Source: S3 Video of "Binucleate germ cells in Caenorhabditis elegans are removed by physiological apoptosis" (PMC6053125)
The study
The authors use live imaging, immunostaining and electron microscopy to examine the cell biology of germ cells that die by physiological apoptosis in the adult hermaphrodite gonad. The germline is a syncytium: germ "cells" are compartments that open through ring channels into a shared central cytoplasm, the core.

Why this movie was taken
To follow mitochondria in living apoptotic germ cells. It shows the loop region of a wild-type gonad in an immobilised live adult. Green is COX-4::GFP, a mitochondrial protein tagged at its own gene; red is the germ cell plasma membrane (mCherry::PH), imaged only every third timepoint to limit bleaching. Labels mark the core, oogonia and direction of flow. The first segment shows the whole loop, with X marking an already shrunken apoptotic cell for size reference. The second replays the same recording magnified, with apoptotic cells numbered 1–4. The printed clock is in minutes, from 00' in the opening frame to 60' in the last; no scale bar is given.

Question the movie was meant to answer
What happens to the mitochondria of germ cells undergoing apoptosis, and how does it relate in time to changes in cell size?

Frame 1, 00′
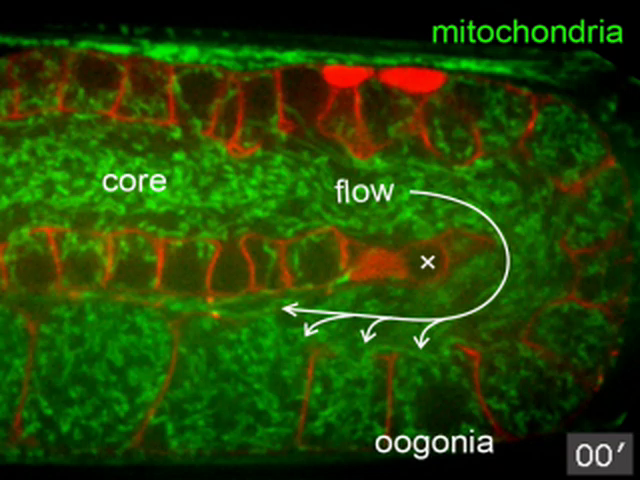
The hermaphrodite germline feeds its future oocytes through a shared cytoplasm, and this is the loop where that supply turns toward the oogonia. Germ cell compartments line the core, their mCherry::PH membranes forming partitions that open inward. From other work, core cytoplasm streams around the loop into enlarging oogonia, while many germ cells here die by physiological apoptosis and are engulfed by somatic sheath cells. A still frame cannot show the flow; the arrows supply its direction.

COX-4::GFP shows mitochondria as short threads packing the core and oogonia. Germ cell compartments hold fewer, mostly squeezed around dark central areas that are probably nuclei, so a dark compartment alone does not mean mitochondria were lost.

Death is already under way in this gonad. The shrunken cell marked X has almost no resolvable mitochondria, and a compact body filled with mCherry::PH signal lies beside it. Two intensely labelled bodies flattened against the outer gonad wall are probably older corpses, perhaps inside sheath cells.

X shows an endpoint without its history. Its mitochondria could have been degraded inside it, have lost their COX-4 signal, or have left through the opening to the core. Following other cells from full size should show which happens, and whether it comes before, during or after shrinkage.

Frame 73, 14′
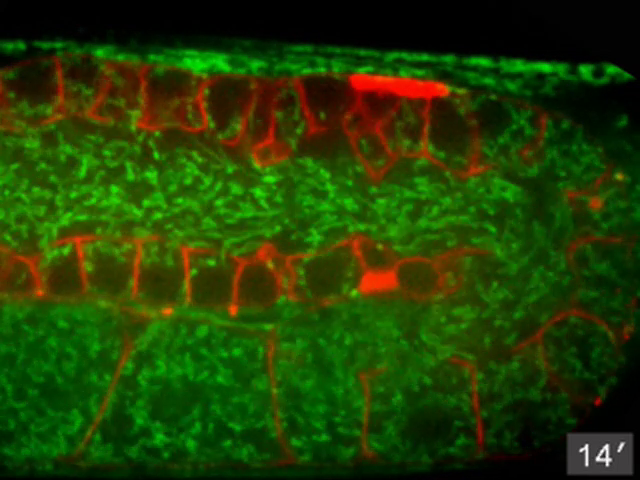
The gonad empties and shrinks dying germ cells while still provisioning oogonia. In the inner row, the cell next to the large round, mitochondria-rimmed germ cell starts near full size with long threads inside. They retreat to its core-facing mouth and are gone by about 06′, while the cell narrows from about 04′ to a membrane-rich wedge at 12′. Across the core, the dark cell beside the outer-wall bodies also loses most of the threads in its wide mouth, so emptying starts before most shrinkage.

Older corpses are processed in parallel. The mCherry::PH-filled body beside X contracts and brightens, as expected of a dead cell condensing, probably inside a sheath cell. The two outer-wall bodies join almost at once into a flattened plate; their phagosomes may have fused, or the corpses may only be pressed together. X keeps its size and stays almost free of mitochondria.

Along the outer row's core-facing edge, two membrane folds become small closed profiles, one enclosing a ring of mitochondria. Several oogonia widen and their partitions shift downstream, consistent with cytoplasmic inflow.

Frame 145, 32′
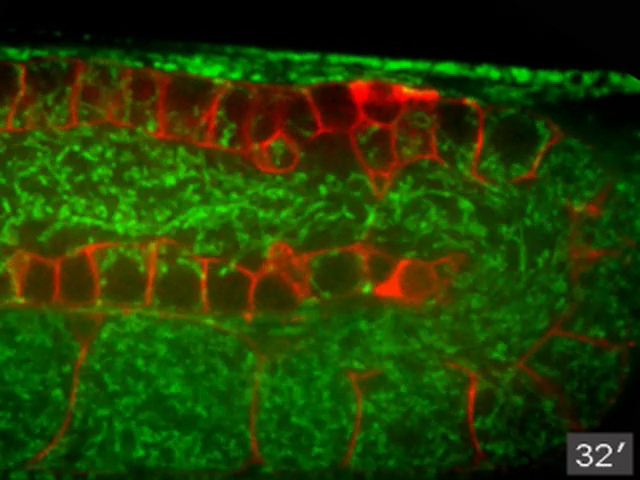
A near full-size germ cell passes its mitochondria toward the core while older corpses are processed. In the inner row, the third cell from the large round, mitochondria-rimmed one holds threads around its core-facing mouth. At 22′ a long strand runs from inside it through the mouth into the core, and by 32′ only a few threads remain at the lip, with little loss of size.

X keeps a similar size, but mCherry::PH signal spreads through its interior, most obviously after 26′. Membrane probe has probably been internalised or released as the dead cell breaks down; a grazing view of its surface could look similar. Its neighbour shrinks to a wedge against it.

The outer-wall plate separates into two masses near 28′, so complete phagosome fusion now looks less likely than pressed-together corpses. A small, mitochondria-poor cell becomes distinct just beneath it, a possible late apoptotic cell.

The small profile bulging into the core enlarges, rounds and shows more mitochondria, so it is not simply a shrinking, emptying cell. Oogonial partitions move farther downstream, showing that provisioning continues.

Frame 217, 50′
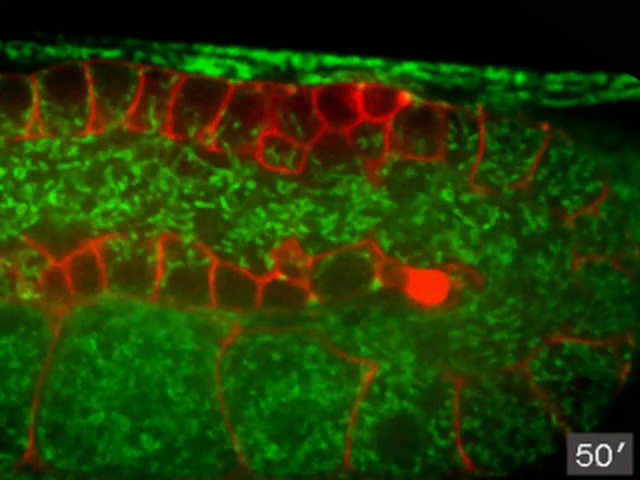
The gonad carries its late corpses further toward breakdown. X changes most: its wedge-shaped neighbour thickens against it, and during 38′ mCherry::PH signal abruptly fills X, turning both into one intense mass that is compact by 50′. X's breakdown probably released membrane material inside its engulfed compartment, although the neighbour could also have merged with X or moved over it. X was already nearly empty of mitochondria, so their loss preceded this step.

In the inner row, the third cell from the large round, mitochondria-rimmed one clears its last threads by about 34′, then loses roughly a quarter of its area. Emptying precedes shrinkage here too.

At the outer wall, the two corpse masses dwindle to small remnants, while the mitochondria-poor cell beneath them becomes a round profile with raised interior mCherry::PH, resembling earlier X.

The tapering germ cell draws in its core-facing tip while keeping some mitochondria. Its full-size neighbour toward the bend shows fewer mitochondria and a nearly closed base by 50′, possibly because its nucleus enters the plane. Oogonia keep advancing.

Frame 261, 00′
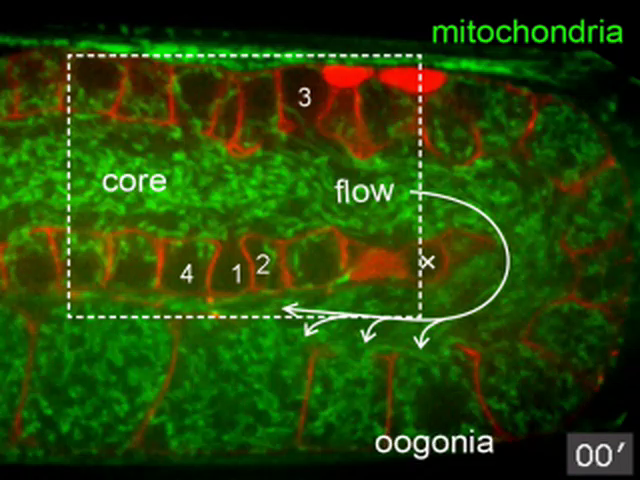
The gonad ends the recording still clearing corpses, with several small, closed, mitochondria-poor germ cells now in place. In the row between core and oogonia, two such cells lie beside the large round germ cell from 50′ to 58′. At the outer wall, the mitochondria-poor round cell gains a brighter mCherry::PH rim and interior, resembling X before its breakdown. X's intense mass changes shape but stays dense, so degradation is unfinished. The large cell nearer the bend stays broad and keeps some mitochondria along its edges, so it may be a healthy cell cut through its nucleus rather than an emptying one.

The clock then returns to 00′ because the recording restarts; the corpses have not reformed. Germ cells 1, 2 and 4 begin much larger than X. Cell 3 is the dark cell beside the outer-wall corpses, not the round cell that later forms beneath them. The two small inner-row cells are probably the endpoints of cells 1 and 4, with cell 2's remnant wedged between them and the large round cell.

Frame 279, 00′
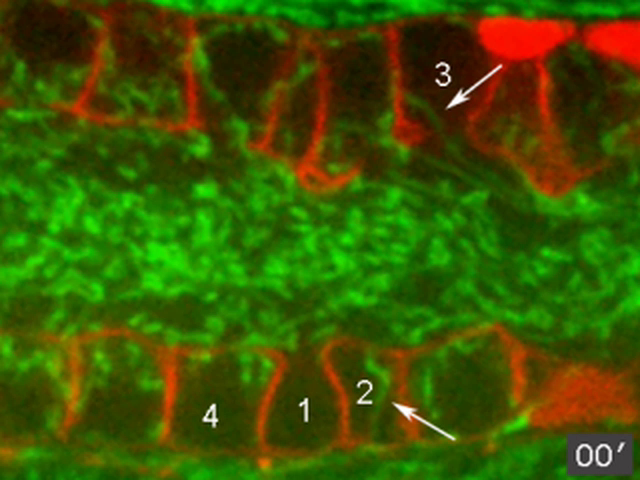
No time passes for the gonad here: the recording holds at 00′ and then enlarges the same moment, which shows how germ cells 1–4 connect to the core before they shrink.

Cell 3 is not empty, as "rather dark" implied. Thin, stretched mitochondria run through its wide mouth, in line with parallel threads at the core's edge, whereas mid-core mitochondria are short and variably oriented. That alignment suggests mitochondria being drawn through the opening by flow, but one moment cannot say whether they are leaving or entering; tracks along microtubules could also align them.

Cell 1 also opens to the core between flared partitions, yet it is full-size with almost no mitochondria. It may have emptied before shrinking, unless its nucleus fills this plane. Cell 2 keeps a long mitochondrion beside its partition, and cell 4 a small cluster near its core-facing side, where membrane largely spans the cell in this plane. If export is the cause, these threads should move intact into the core, rather than fragment or fade in place.

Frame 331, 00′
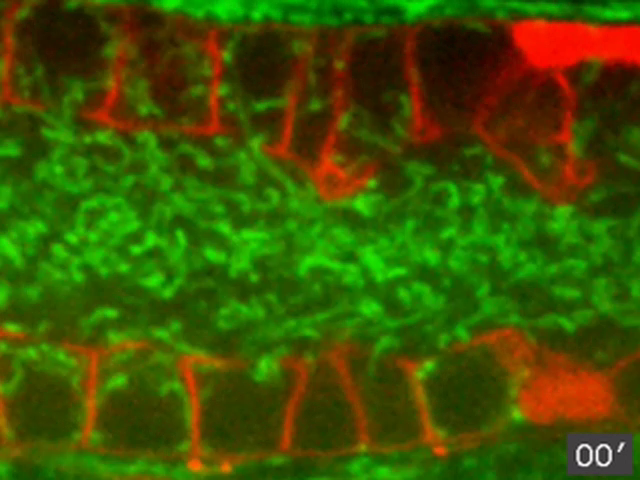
Germ cells 2 and 3 move their mitochondria toward the core while still close to full size. In cell 2, a branched thread stretching almost to the base draws toward the core-facing side, leaving the deep cytoplasm clear; at the end one short thread still sits in the mouth. At cell 3, a long forked thread spans the mouth and trails along the neighbour's membrane into the core; then cell and mouth are nearly clear. No swelling or fragmentation is visible, and withdrawal from base to mouth favours intact export over breakdown in place. Cytoplasm drawn toward the core, or transport along microtubules, could carry them; the movie does not separate these.

The clock still reads 00′, but it holds that label for about 20 timepoints, against 8 for each later 2′ step, so this probably took around 5 minutes.

Cell 1, already empty, narrows toward its mouth into a wedge, suggesting that volume loss follows. Cell 4 keeps its size, with its small cluster now near a gap facing the core, perhaps next to leave.

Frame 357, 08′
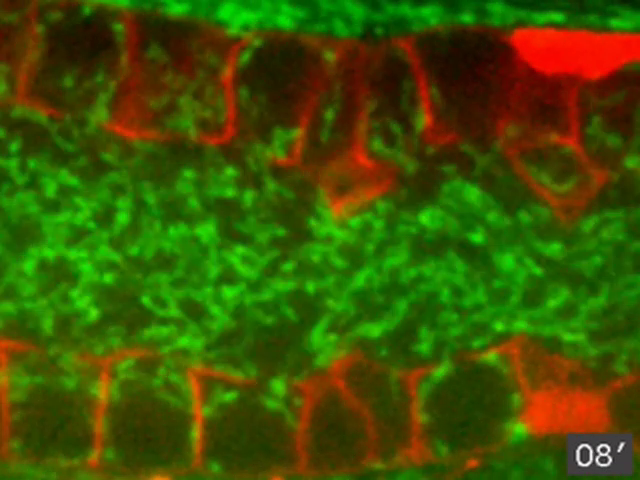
Germ cell 2 loses its last thread from the mouth and begins to shrink. The thread sits at the core-facing opening through 04′ and is gone by about 06′; by 06′–08′ the cell has lost roughly 30% of its area in this plane, as cell 1's wall bows into it and its base narrows. Shrinkage therefore follows closely on emptying here.

Cell 1 closes after it has emptied: its partitions draw together by about 04′ until the mouth becomes a membrane-bound tip, and its area falls by about a fifth without mitochondria reappearing.

In cell 4, threads gather at the gap between its membrane flap and cell 1, and around 04′–06′ a long strand runs from that gap past cell 1's tip along the core edge. Such a continuous thread fits mitochondria leaving whole, although core mitochondria streaming past could add to it. A few remain at the mouth at 08′, so its emptying is partial.

Cell 3 stays nearly clear, with only occasional thin threads at its still-open mouth, so losing mitochondria does not require immediate closure.

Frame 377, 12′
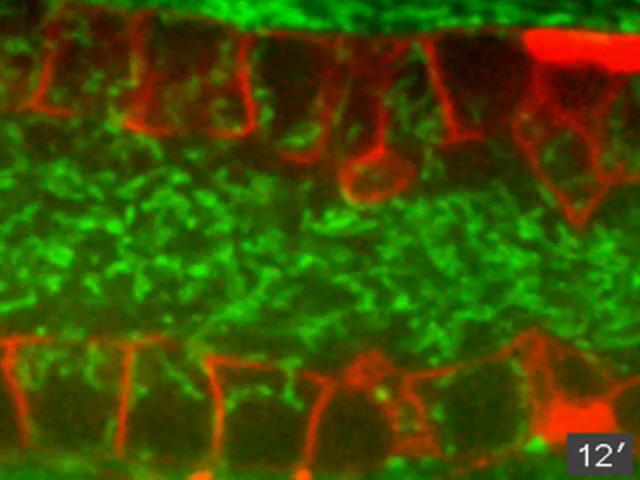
Germ cell 2 completes most of its shrinkage within minutes of emptying. Already narrowed at 08′, it is about half its 02′ area by 10′–11′ and slightly less at 12′, leaving a membrane-rich wedge pressed between cell 1 and the large round germ cell, with a small closed profile at its core-facing end. The loss runs over several minutes while its opening narrows, rather than in a sudden collapse. Its cytoplasm could have drained into the core before the opening sealed, although no outflow is directly visible. A compact COX-4::GFP spot beside the wedge may be a retained mitochondrion or part of an enwrapping sheath cell.

Cell 1 stays empty but rounds and bulges into the vacated space, so its own shrinkage has stalled since 08′.

Cell 4 keeps threads inside, one spanning its mouth at 12′ as its membrane flap extends across. Their number does not fall steadily, so the net direction of movement remains uncertain. Cell 3 remains dark, wide and open.

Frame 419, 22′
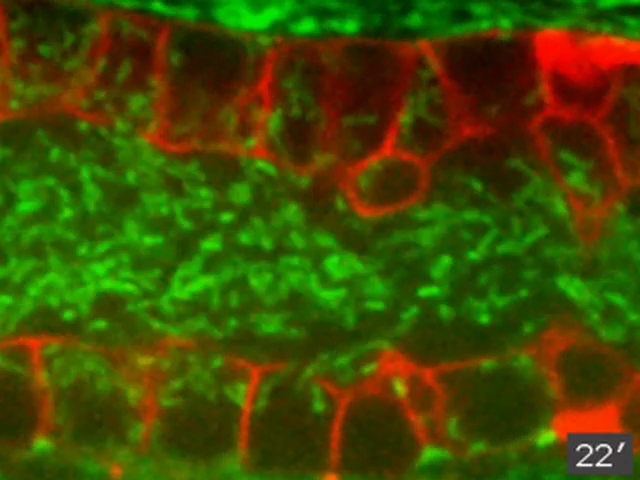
Germ cell 4 now gives the clearest sign of sending mitochondria out through its mouth. It stays near full size with threads moving in and out of view around the opening until about 20′. At 22′ a long, smoothly curved strand reaches from deep inside it, through the gap and past cell 1's tip. Within about a minute its inner part has gone and strands lie outside along the core's edge, with clusters left at both partitions. The tissue holds nearly still at that moment while the core streams past, so outward transport fits better than a change of plane. Emptying is still incomplete.

Cell 2 stays a narrow wedge, while cell 1 shrinks only slowly, empty and apparently closed at this plane, so cells differ in how fast volume loss follows emptying.

Cell 3 remains wide, dark and apparently open. A separate small cell beneath the outer-wall corpses becomes a distinct closed profile from 18′.

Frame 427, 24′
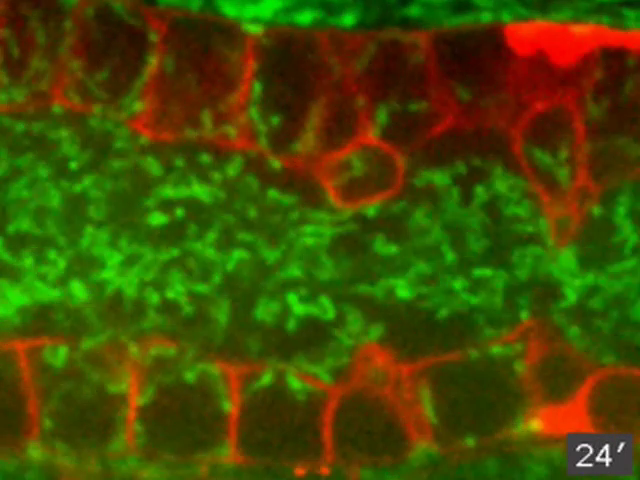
Germ cell 4 keeps its last mitochondria at the mouth while its deeper cytoplasm stays nearly clear, so its emptying is stalled or incomplete. The long strand leading into the core goes early. Short threads then gather between the two partitions, and by 24′ they line the inner side of a partly bridging membrane lip. The opening may be narrowing before every mitochondrion has left, although a late shift of tissue and focus could also bring the lip into view. Cell 4 has lost little volume, so its mitochondria still go before shrinkage.

Cell 2's remnant tightens further into a dense membrane wedge with a small closed tip, as expected of continuing condensation, while empty cell 1 stays large and rounded. Across the core, cell 3 remains dark and broad; hazy membrane along its core side hints at closure but could be a grazing view. The small round cell bulging into the core retains mitochondria, so small size alone does not mean emptying.

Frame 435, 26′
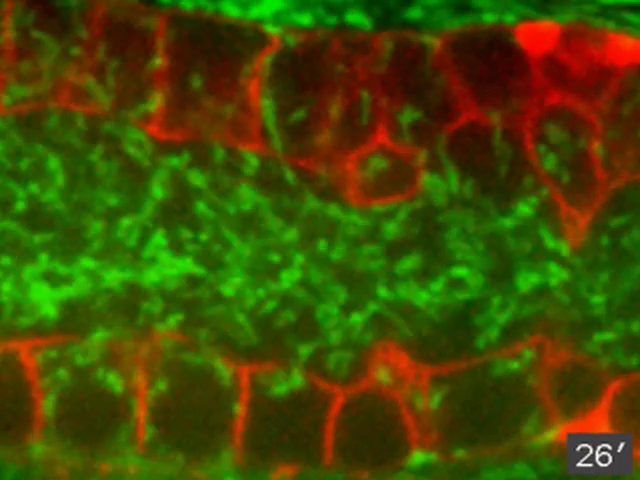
Germ cell 4 is still trading mitochondria across an open mouth, so the closure I suggested at 24′ was premature. Threads converge on the gap and briefly bridge from inside to the core. By 26′ the membrane lip spans less of the opening and a cluster sits just inside it, while the deeper cytoplasm stays clear. Core mitochondria drift past faster than the membranes shift, so local streaming could pull threads out, but this interval shows no net export.

Cell 3, by contrast, now has a sharper membrane boundary on its core side, supporting closure well after it emptied. Tilting or refocusing could contribute, since membrane is sampled sparsely. Threads below that boundary lie outside it, so they are not evidence of refilling.

Cell 1 remains empty and rounded beside the compact remnant of cell 2, with no further clear collapse. The outer-wall corpses are already separating into two masses, slightly earlier than the 28′ I gave before.

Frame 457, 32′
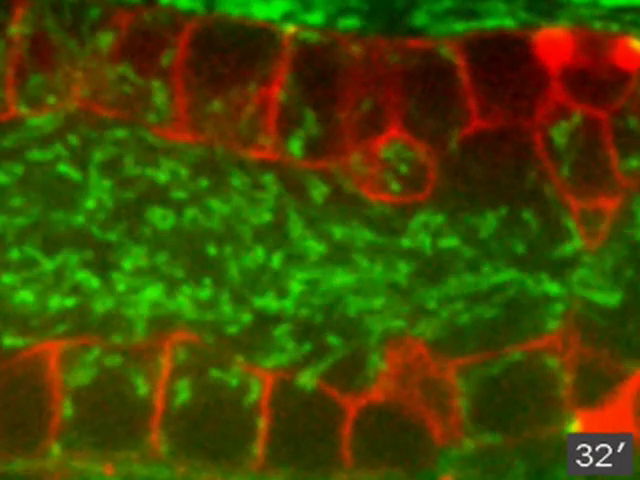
Germ cell 4 has almost emptied while staying near full size: its last threads shift from just inside the mouth to the lip, and at 32′ a short strand points from the gap into the core. This restores the case for export that stalled at 26′. Nearby core mitochondria also line up into long parallel strands from about 30′, as streaming would produce, though threads passing in the core could mimic exit.

Cell 2 appears to move into later breakdown. Its wedge fills with hazy mCherry::PH signal, probably internalised membrane, and the compact COX-4::GFP spot fades from view; a grazing cut could contribute to both.

Cell 3's core-side membrane is now nearly continuous, and the cell is about a third smaller than at the start, so it has shrunk slowly, well after emptying. Threads in the space below it also disappear, so that space may be another compartment clearing or a change in plane.

In the tapering germ cell beside cell 3, a membrane now crosses near the tip, separating a small closed profile from a body that still holds mitochondria; narrowing need not follow emptying.

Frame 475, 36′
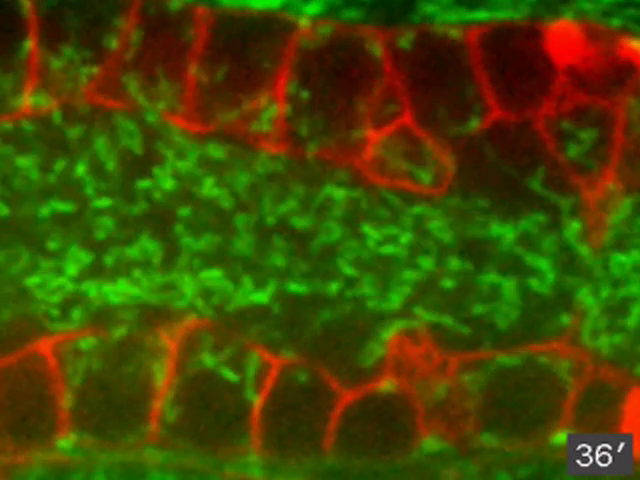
Germ cell 4 completes its emptying and starts to shrink. Around 34′ long mitochondrial strands slope along the core edge and converge on its gap. By 36′ they are gone, the compartment is almost free of COX-4::GFP, and membrane nearly spans the mouth. Only now does its area drop, by roughly a quarter since 32′, as its partitions come closer together, so emptying again precedes shrinkage. Its neighbour away from cell 1 keeps both its size and the threads around its dark centre, so both changes are selective.

The core keeps streaming at a steady pace, although its long strands give way to short, variably oriented mitochondria; several partitions sharpen late, so a focal change may explain that.

Cell 2's wedge becomes a lumpy, membrane-rich body at the core edge with a faint base, consistent with continuing breakdown. Cell 1 stays empty and domed.

Beside cell 3, the tapering cell's small closed tip becomes hazy with mCherry::PH while its body retains mitochondria. Cell 3 is now closed and about two-fifths smaller than at 00′.

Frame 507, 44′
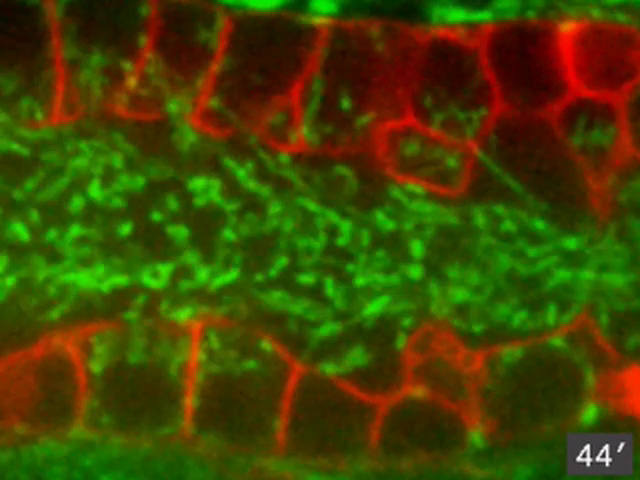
Germ cell 4 stays empty, at about 70% of its starting area, although a small gap remains in its core-facing membrane. From 40′ core mitochondria crowd the notch outside the gap, and a few touch the lip, yet none reach its deep cytoplasm. Something besides a fully sealed membrane may keep it clear, perhaps net outflow or a block at the mouth.

Cell 2's hazy remnant becomes small, sharply bounded closed chambers, still with almost no mitochondria. Cell 1 remains empty and domed, and gets lower.

In the germ cell between cell 3 and the small round bulging cell, threads gather at the core-facing opening after 40′. By 44′ a long, straight mitochondrial strand runs from this opening toward the core, resembling cell 3's at the start. This may be another exporting cell, but direction is unproven. Cell 3 stays dark and closed, a little over half its starting size.

Beside cell 3, the outer-wall corpse's intense mass dwindles to a bright edge on the round, mitochondria-poor cell, which now stands out. Core flow continues, with long, aligned strands again by 40–44′.

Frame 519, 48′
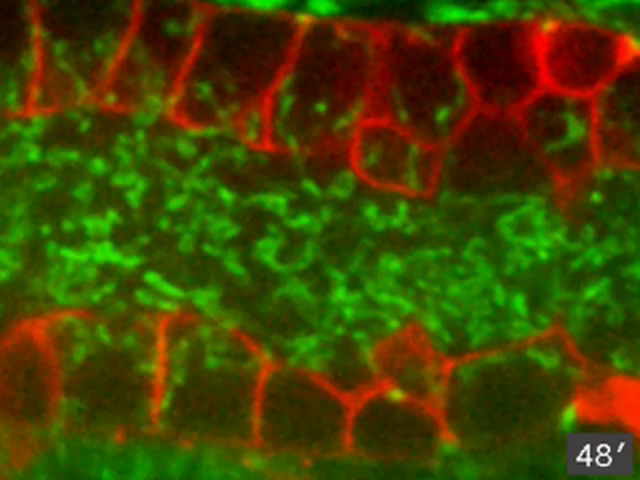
The possible exporting germ cell beside cell 3 does not empty. The mitochondrial strand outside its opening shortens early and is gone by 48′, yet threads still run inside the cell, including a long curved one around 46′. The strand may have left, drawn back or slipped out of plane, so my suggestion of export here is weaker.

Core streaming is interrupted. Mitochondria flow steadily past the germ cell partitions toward X until late in 46′, then stop relative to them; within moments the whole tissue lurches back upstream, and the core is still not advancing at 48′. Long, aligned strands give way to short, curved mitochondria. That timing fits flow stretching and aligning mitochondria, although focus shifts with the lurch. A contraction of the animal or gonad sheath could cause both, but nothing here reports it.

Cell 2's remnant looks more filled with mCherry::PH signal at 48′, its chambers obscured, but this coincides with the lurch, so a change of plane is the likelier cause. Emptied cells 1 and 4 stay low. Membrane again nearly bridges cell 4's mouth, but sealing remains unproven.

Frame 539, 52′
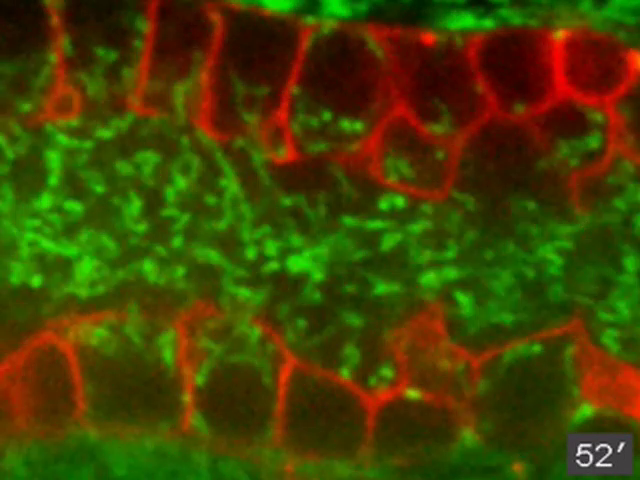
Germ cells 1 and 4 stay empty although the core beside them has almost stopped flowing. Streaming is nearly halted until about 52′ and then picks up again, yet no mitochondria drift into either cell, so ongoing flow is not what keeps them clear. Both now look sealed at this plane: cell 4's core-facing membrane remains continuous through 52′, and core mitochondria gather in the notch above it without entering. Cell 4 holds its reduced size, while cell 1's dome flattens slightly, perhaps from further shrinkage or a tilted plane.

Cell 4's other neighbour makes a useful contrast: mitochondria cluster in its open mouth and briefly extend into the core, yet by 52′ a branched network still caps its probable nucleus. Movement through an opening therefore does not by itself mean emptying; apoptotic cells probably need sustained net export.

The candidate beside cell 3 now has fewer threads, mostly near a rounded, closed-looking base, so it may be emptying after all, though the tissue shifts.

Cell 2's remnant keeps hazy mCherry::PH signal, with a few small COX-4::GFP spots in or over it.

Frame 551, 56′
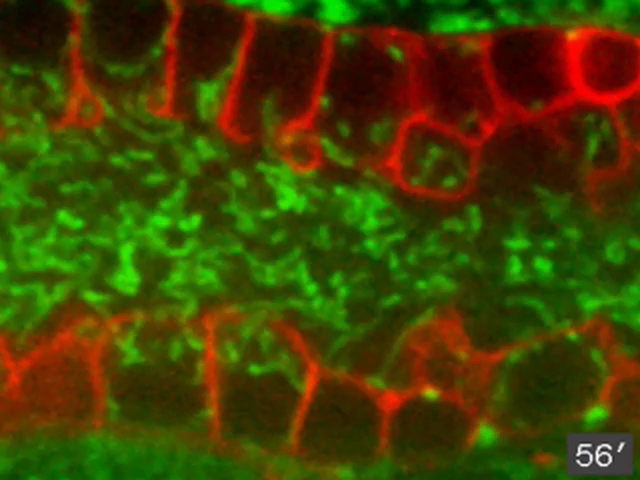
The gonad holds germ cells 1 and 4 in an emptied, apparently sealed state as the core flows past again. Both stay nearly free of mitochondria behind continuous membrane, and both sit lower than their mitochondria-containing neighbours, at roughly 60–70% of their starting areas. Round mitochondria in the notch above them clear during 54′, and by 56′ long, thin strands run there beside cell 2's remnant. Core flow can evidently stretch mitochondria outside closed cells, so such strands alone do not prove export.

The candidate beside cell 3 is down to a few spots at its base while still broad, which would fit emptying before shrinkage, although the tissue moves through this interval. Cell 4's other neighbour keeps its network and its size.

Cell 2's remnant shows pale chambers again, so it has not filled for good. Across the core, a small closed profile at a partition tip rounds up, perhaps a folded membrane lip.

